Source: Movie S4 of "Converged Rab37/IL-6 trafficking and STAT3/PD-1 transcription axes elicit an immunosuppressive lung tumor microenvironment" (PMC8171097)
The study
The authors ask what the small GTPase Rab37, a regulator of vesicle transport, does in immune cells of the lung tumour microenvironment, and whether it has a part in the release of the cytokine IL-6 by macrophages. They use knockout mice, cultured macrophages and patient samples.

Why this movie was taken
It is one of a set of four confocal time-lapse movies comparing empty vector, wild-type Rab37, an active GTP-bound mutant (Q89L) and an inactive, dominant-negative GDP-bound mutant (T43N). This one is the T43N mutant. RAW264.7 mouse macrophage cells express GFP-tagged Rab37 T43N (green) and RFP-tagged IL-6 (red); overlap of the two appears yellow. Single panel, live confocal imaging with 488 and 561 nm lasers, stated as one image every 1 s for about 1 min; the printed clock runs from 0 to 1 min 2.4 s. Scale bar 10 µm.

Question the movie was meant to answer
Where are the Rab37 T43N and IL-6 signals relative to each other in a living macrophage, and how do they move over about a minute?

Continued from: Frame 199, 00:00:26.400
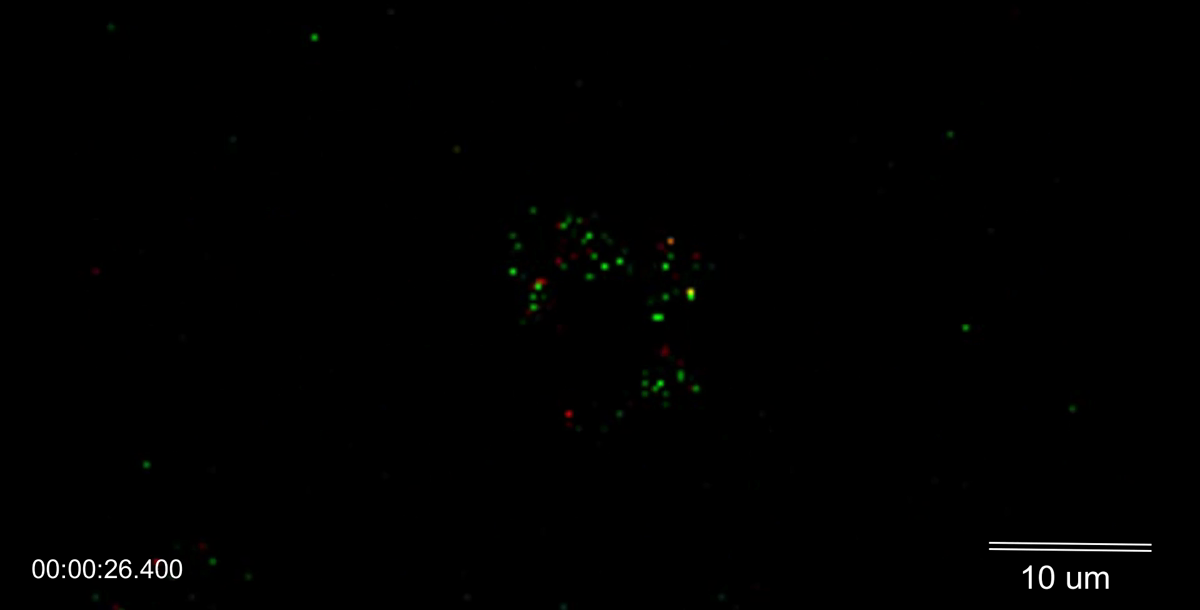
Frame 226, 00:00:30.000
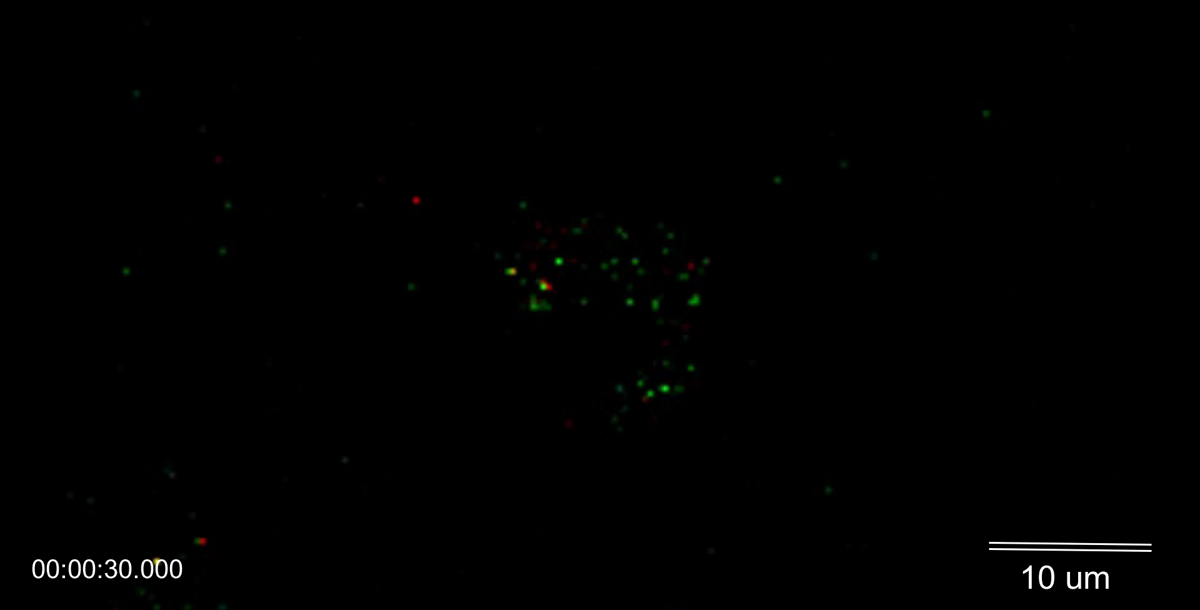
The macrophage's far-flank compartment starts to shift position. Rab37 T43N lies beside IL-6 at 27.6 s, then appears about 0.3 µm farther along the flank at 28.8 s and about 0.6 µm away by 30.0 s, in the direction of the lower group. IL-6 stays near the old place, weakens and is not detectable there at 30.0 s. The mutant-bearing membrane may be moving away, or one structure bearing both labels may be moving while IL-6 is too weak to register.

In the IL-6-rich cluster, the outer-edge site regains IL-6 at 27.6 s and carries both proteins through 30.0 s, after several seconds of mainly Rab37. The deep site also keeps both labels at its usual place. The cluster therefore holds two steady contacts, on shared or closely packed membranes.

The Rab37 surge has ended. IL-6 on the lower border holds until 27.6 s, then dims without an outward path. A bright IL-6 speck several micrometres beyond the cluster appears only in the last image, so it is not a released carrier. A mixed spot in a distant patch may belong to a neighbouring cell.

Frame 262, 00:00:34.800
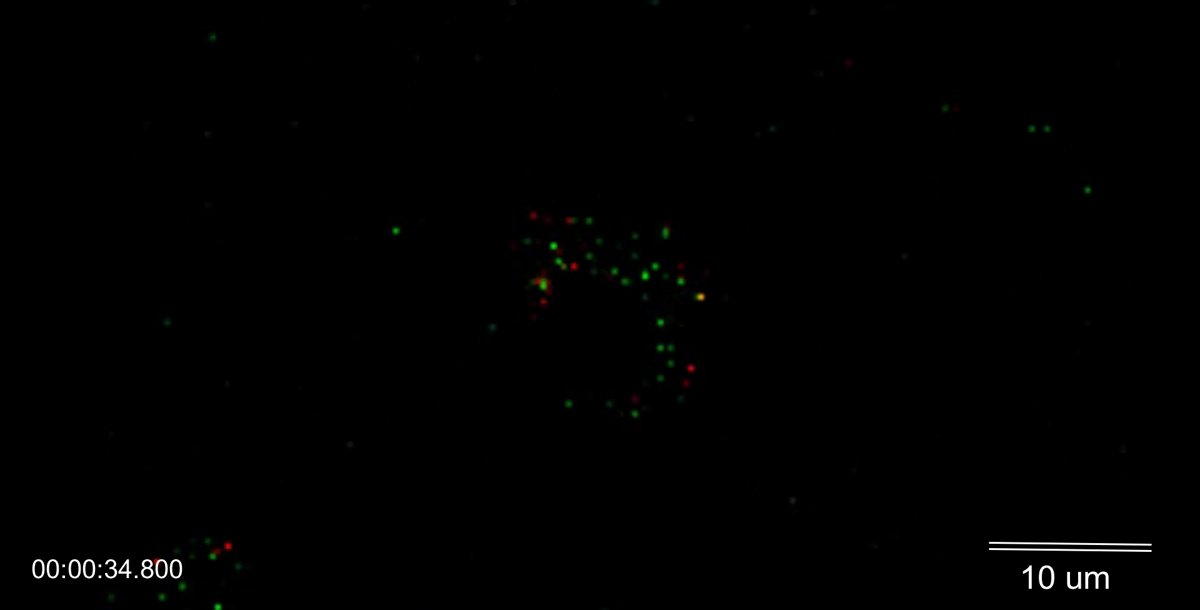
The macrophage's far-flank compartment shows IL-6 and Rab37 T43N together again, but about 0.6 µm farther along the flank than before 29 s. IL-6 reappears close to the displaced Rab37 by 31.2 s, a bright mixed spot forms by 32.4 s, and both signals then hold this new place to 34.8 s. The simplest reading is that one compartment carrying both proteins, or vesicles bound together, has shifted in a few seconds, at roughly 0.2 µm per second. Replacement by a second double-labelled compartment at the new place is also possible. The deep cluster site keeps its position, so the whole cell has not slid.

In the IL-6-rich cluster, the deep site remains double-labelled, whereas the outer-edge site keeps IL-6 but loses the mutant, and by 34.8 s both are undetectable there. Rab37 continues to line the inner flank, with little IL-6.

The IL-6 speck beyond the cluster vanishes without moving, so it shows no secretion. The distant patch keeps signal in both channels, making a neighbouring cell likelier than noise.

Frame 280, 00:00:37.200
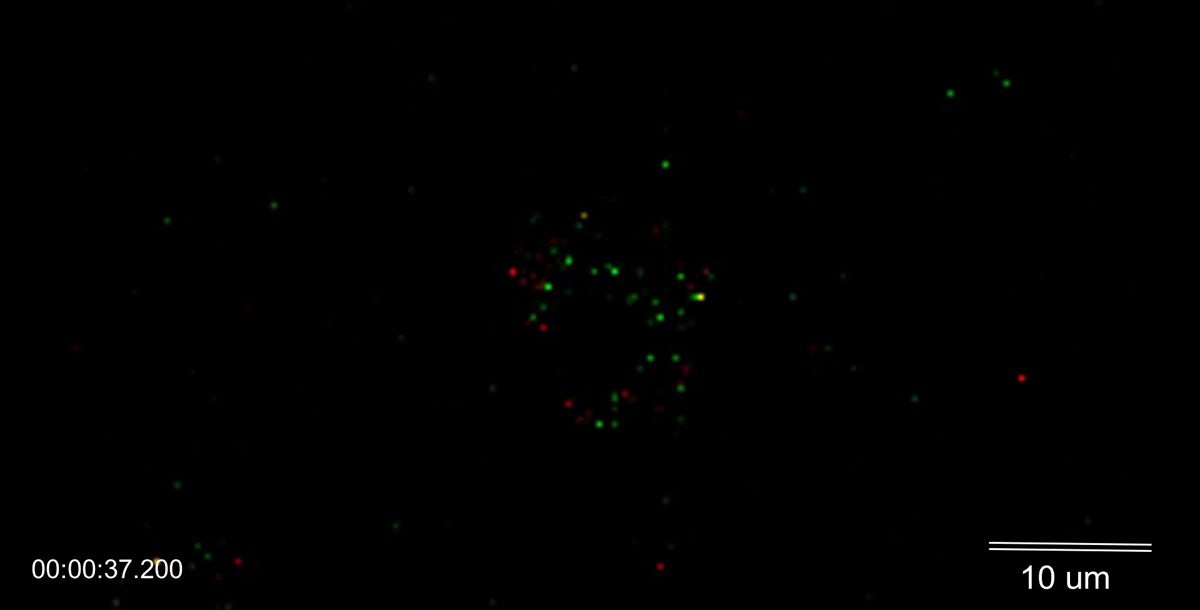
The macrophage keeps IL-6 and Rab37 T43N together at the new far-flank position, now double-labelled for almost 5 s. IL-6 is slightly stronger at 34.8 s, and Rab37 dominates by 36.0 s, extending about 0.3 to 0.4 µm toward the cell interior. The shape survives to 37.2 s, but the last two images share a scan. Both proteins on part of one elongated membrane, or a vesicle lodged against another, would fit; the microscope cannot choose between them.

Along the lower border, one spot passes from Rab37 to mixed to IL-6 alone. It looks like a handover, but blending of successive scans produces the same intermediate. A bright IL-6 speck outside the cell has no path from it.

In the IL-6-rich cluster, the deep site keeps both labels, with somewhat more Rab37 than IL-6. The outer-edge site has IL-6 again at 37.2 s, free of mutant. IL-6 gains ground along the lower border with no connecting track, so neither transport nor secretion can be inferred.

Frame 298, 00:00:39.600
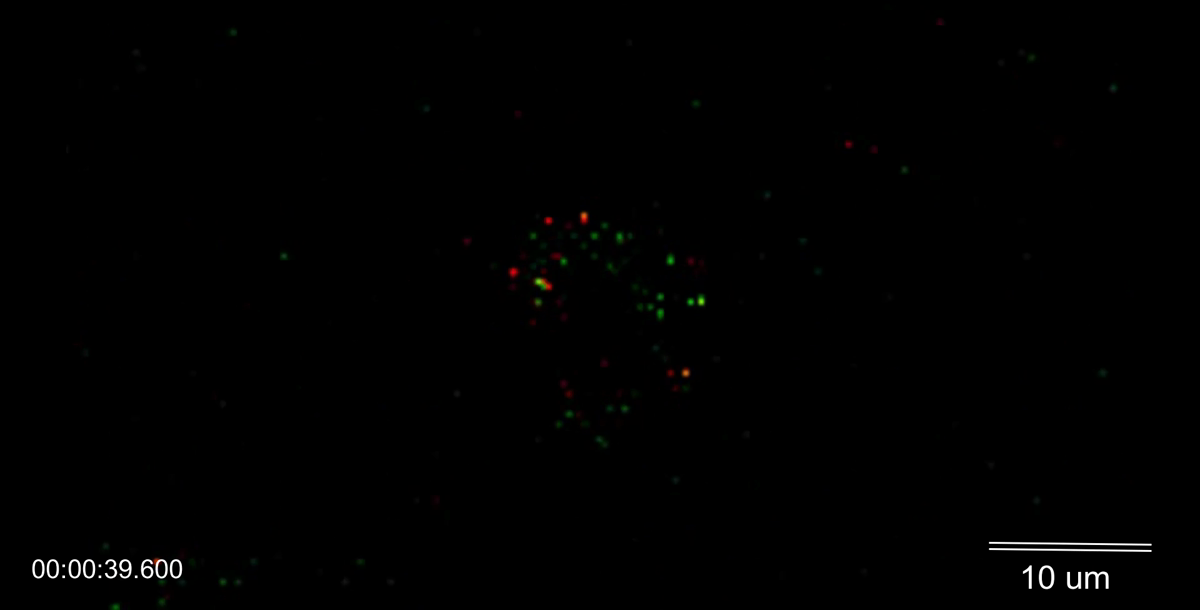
The macrophage's far-flank compartment stays double-labelled to 38.4 s and then favours Rab37 T43N. By 39.6 s its IL-6 has fallen to about a third, while Rab37 remains bright with a second Rab37 spot about 0.6 µm toward the cell interior. IL-6 has no visible outward path. One low IL-6 scan would explain the change as well as departure would, and it does not distinguish separate membranes from a shared one.

The deep site in the IL-6-rich cluster brightens strongly in both labels and remains mixed or closely apposed within about 0.7 µm. This may be several packed carriers or one larger compartment. At the cluster's outer edge, bright IL-6 holds without detectable mutant for the whole 2.4 s, so some IL-6 compartments can lack it for several scans.

In the lower group, IL-6 brightens and becomes partly mixed in the last image, too briefly to call recruitment. A similarly brief spot appears at the cluster's upper edge. IL-6 along the lower border fades without a traceable run, so secretion cannot be inferred.

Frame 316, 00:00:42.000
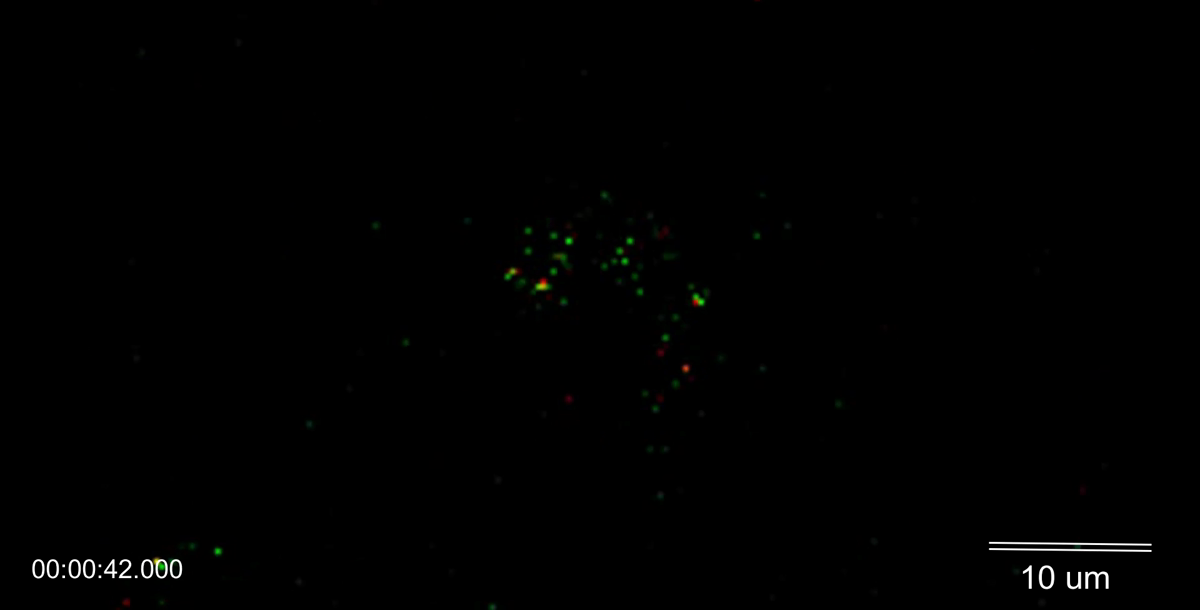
The macrophage's three main IL-6 sites all carry Rab37 T43N at the end of this interval. On the far flank, IL-6 returns by 40.8 s among bright Rab37 spots, all within about 0.7 µm, and strengthens at 42.0 s. Several mutant-bearing vesicles around one IL-6 compartment, or parts of a single larger compartment, would look like this. Deep in the IL-6-rich cluster, IL-6 reaches its brightest level so far at 40.8 s with little mutant, and at 42.0 s both are strong. At the outer edge, IL-6 seen alone until 39.6 s becomes mixed by 40.8 s and Rab37 grows further at 42.0 s.

These changes are not all in step, so a single focus shift does not explain them, but independent scan-to-scan fluctuation at each site could. They are therefore not proof of exchanging partners.

The lower group's mixed spot becomes mainly IL-6. The mixed spot on the cluster's upper edge is confined to the two images that share a scan and then vanishes without a path, so it is not evidence of secretion. Rab37 again lines the inner flank.

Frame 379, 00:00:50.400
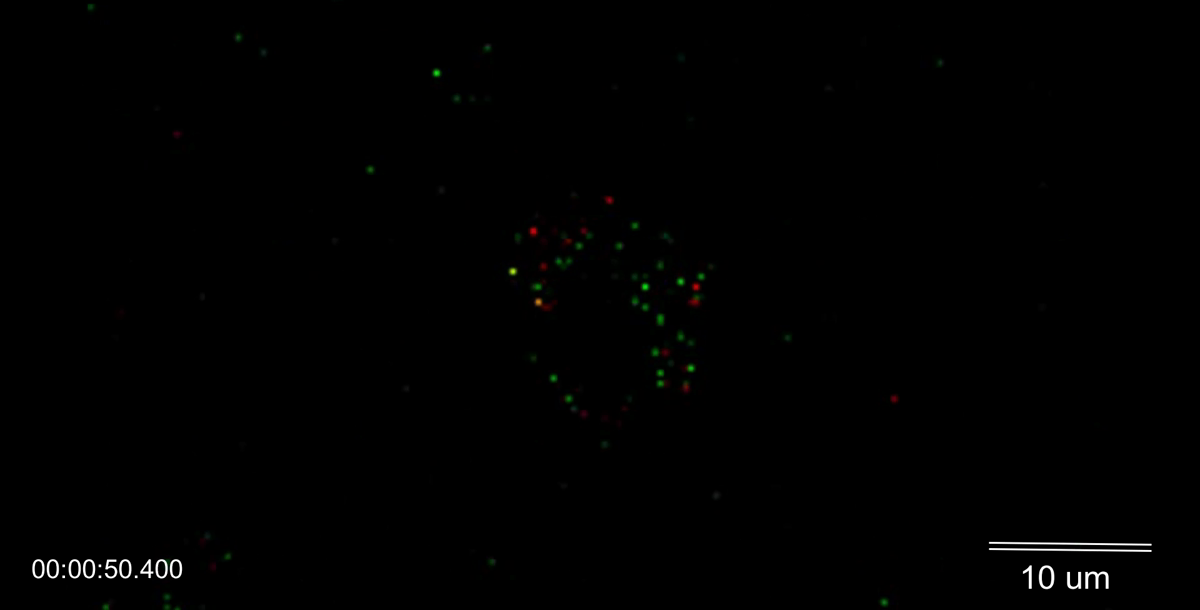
A double-labelled site at the outer edge of the macrophage's IL-6-rich cluster is now held steadily. Over 8.4 s it keeps its place: IL-6 and Rab37 T43N look slightly offset until about 44.4 s, then form one compact mixed spot that leans to Rab37 near 46.8 s and evens out by 50.4 s. So many independent scans rule out chance overlap. A shared membrane, perhaps with the mutant held by its exchange factor, tightly packed vesicles or an autofluorescent granule remain possible.

The other sites behave differently. On the far flank, IL-6 stays mixed with Rab37 to about 46.8 s and then continues largely without it. The deep site loses most IL-6 from 45.6 to 50.4 s, a low spell several scans long, although Rab37 returns there by 48.0 s. IL-6 meanwhile is strong about 1 µm away at 44.4 to 45.6 s and again at 50.4 s, the last time mixed; whether it moved there cannot be traced.

Rab37 also lines the lower inner flanks by the end, outlining the presumed nucleus more fully. No IL-6 carrier shows a traceable run outward.

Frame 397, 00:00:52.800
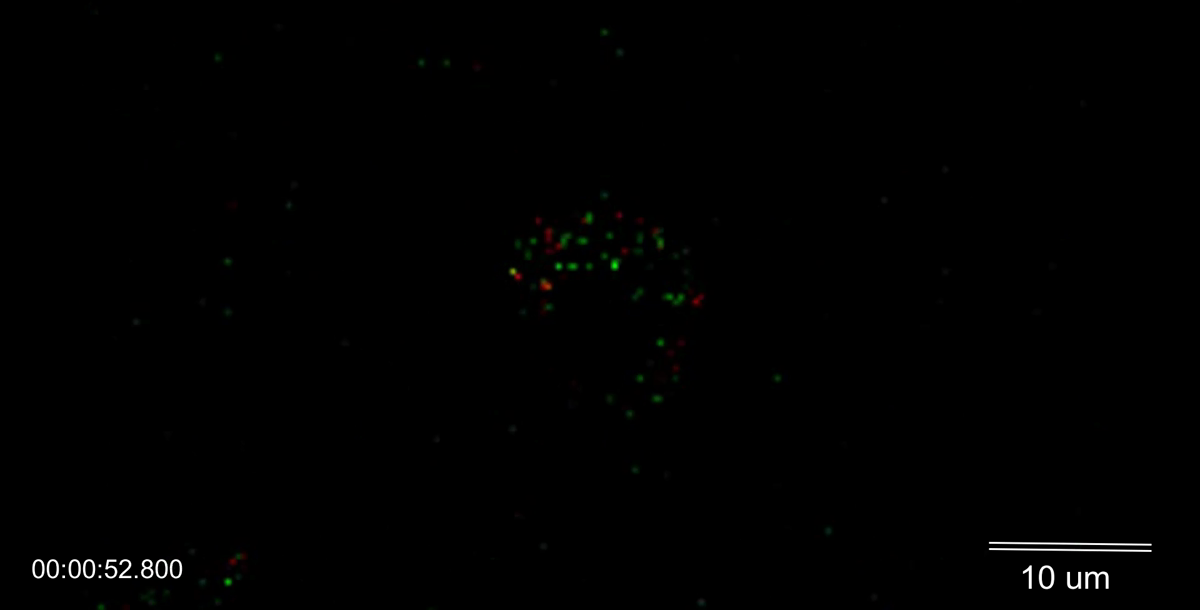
The macrophage keeps IL-6 and Rab37 T43N together at the outer edge of the IL-6-rich cluster. The compact spot leans toward IL-6 by 51.6 s; at 52.8 s a mixed spot keeps the site and additional IL-6 lies about 0.4 µm toward the cell interior. Two tightly apposed vesicles, division of one compartment, or just uneven sampling near the resolution limit would look like this, and a single image cannot separate them.

The deep site regains IL-6 and carries both labels again after its low spell, so that IL-6 had not been lost from this region for good. The mixed spot about 1.1 µm away weakens at the same time, but no carrier is seen passing between the two places. On the far flank, IL-6 persists with less Rab37, now at the lower of two nearby positions.

Rab37 lines the upper inner border and vanishes from the flank below the cluster, so the fuller outline was transient, perhaps through focus or sampling. No outward IL-6 run is visible.

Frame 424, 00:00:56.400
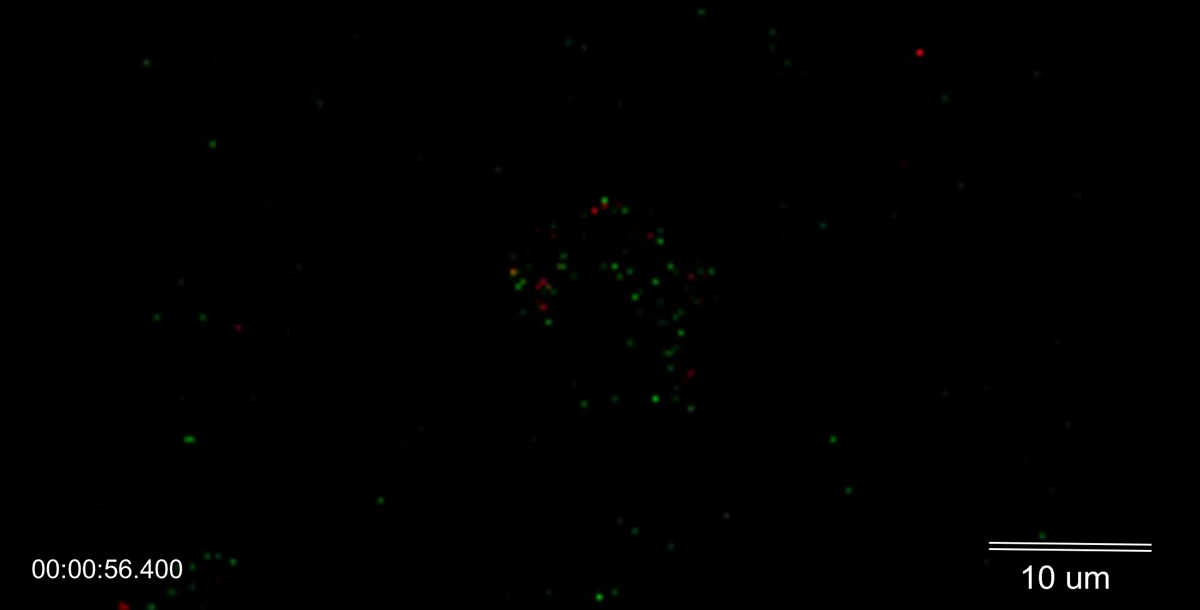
The macrophage's far-flank compartment fades in both labels. IL-6 and Rab37 T43N are weak but present there at 54.0 s, decline together by 55.2 s and are almost gone at 56.4 s. A joint loss is what movement of one structure out of the thin optical section would give; with no outward path, it does not show IL-6 release. IL-6 also falls across the whole cell over this interval, and Rab37 somewhat less, so a small focal shift may contribute.

At the outer edge of the IL-6-rich cluster, the mixed spot keeps its place to 56.4 s. The neighbouring IL-6 seen at 52.8 s persists at 54.0 s in an image sharing a scan, then is gone, so no parting vesicle was followed. A shared membrane, tightly held vesicles and an autofluorescent granule all remain possible.

The deep site is dim at 55.2 s and has IL-6 again at nearly the same place by 56.4 s, as before. Rab37 thins along the upper inner row and shows again down the far inner flank, with no traceable link between the regions.

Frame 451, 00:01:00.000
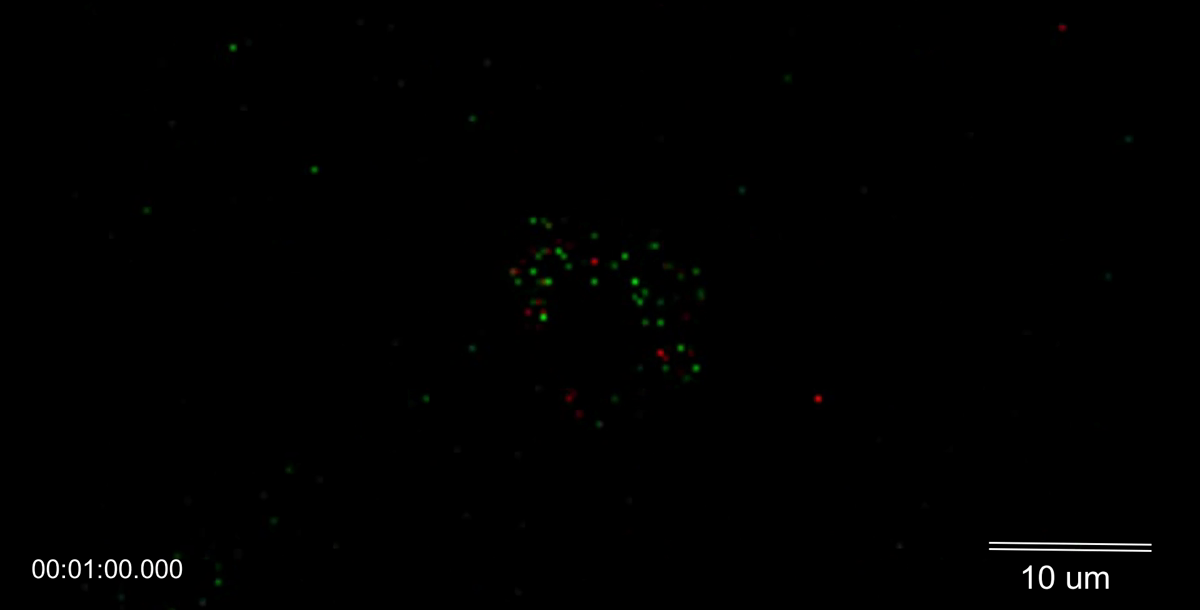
The macrophage's strongest overlap of IL-6 and Rab37 T43N now lies low in the IL-6-rich cluster, about 1.1 µm from the deep site. An IL-6 spot was already there; a bright mixed spot appears at 57.6 s and remains at 58.8 s, but those two images share a scan, so it may have lasted only about a second. By 60.0 s both labels are weaker and mainly Rab37 remains about 0.6 µm below, where it was already present at 58.8 s. Nothing requires a vesicle to have moved or lost cargo.

The far-flank compartment remains nearly undetectable in IL-6, with only weak Rab37, so its fading lasts several scans. The outer-edge site keeps dim IL-6 while its mutant drops and partly returns by 60.0 s. The deep site ends mainly as Rab37.

IL-6 shows in the lower group and along the lower border, mostly free of Rab37, with no track between these places. A bright IL-6 speck about 7 µm beyond the lower group appears only at 60.0 s, so it cannot be called secretion.

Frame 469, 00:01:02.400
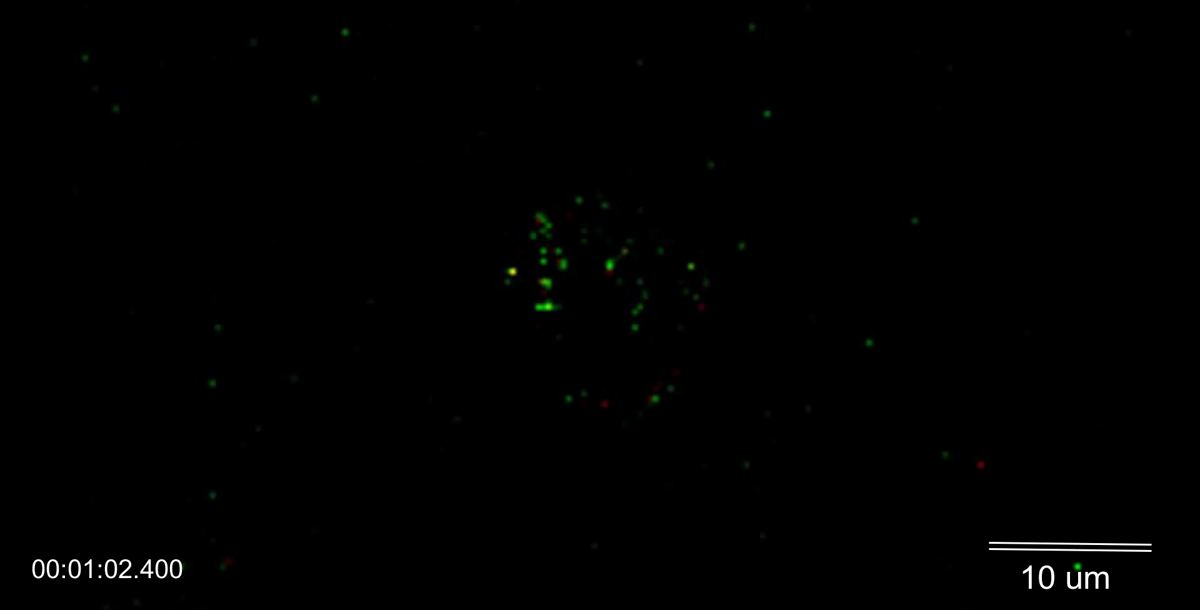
The macrophage ends the minute with IL-6 and Rab37 T43N together again at the outer edge of the IL-6-rich cluster. IL-6 is dim at 61.2 s beside strong Rab37, and at 62.4 s both are bright in a compact spot at the same site. Its persistence through earlier fluctuations argues for one lasting structure there: a shared compartment, packed vesicles or an autofluorescent granule.

Low in the cluster, Rab37 forms a bar about 1.4 µm long but only one image element thick, nearly unchanged at 61.2 and 62.4 s, which share a scan. It could be a short tubule or a row of vesicles, but a scanning streak is at least as likely. The deep site keeps some IL-6 with more Rab37.

IL-6 near the upper edge, in the lower group and beyond the cell vanishes after 61.2 s, as two-image specks do, so no secretion is shown. Over the minute the brightest IL-6 sites mostly carried the mutant, while much of the inner arc held Rab37 with little IL-6, and no carrier made a traceable run outward. Whether T43N causes this pattern needs the companion movies.

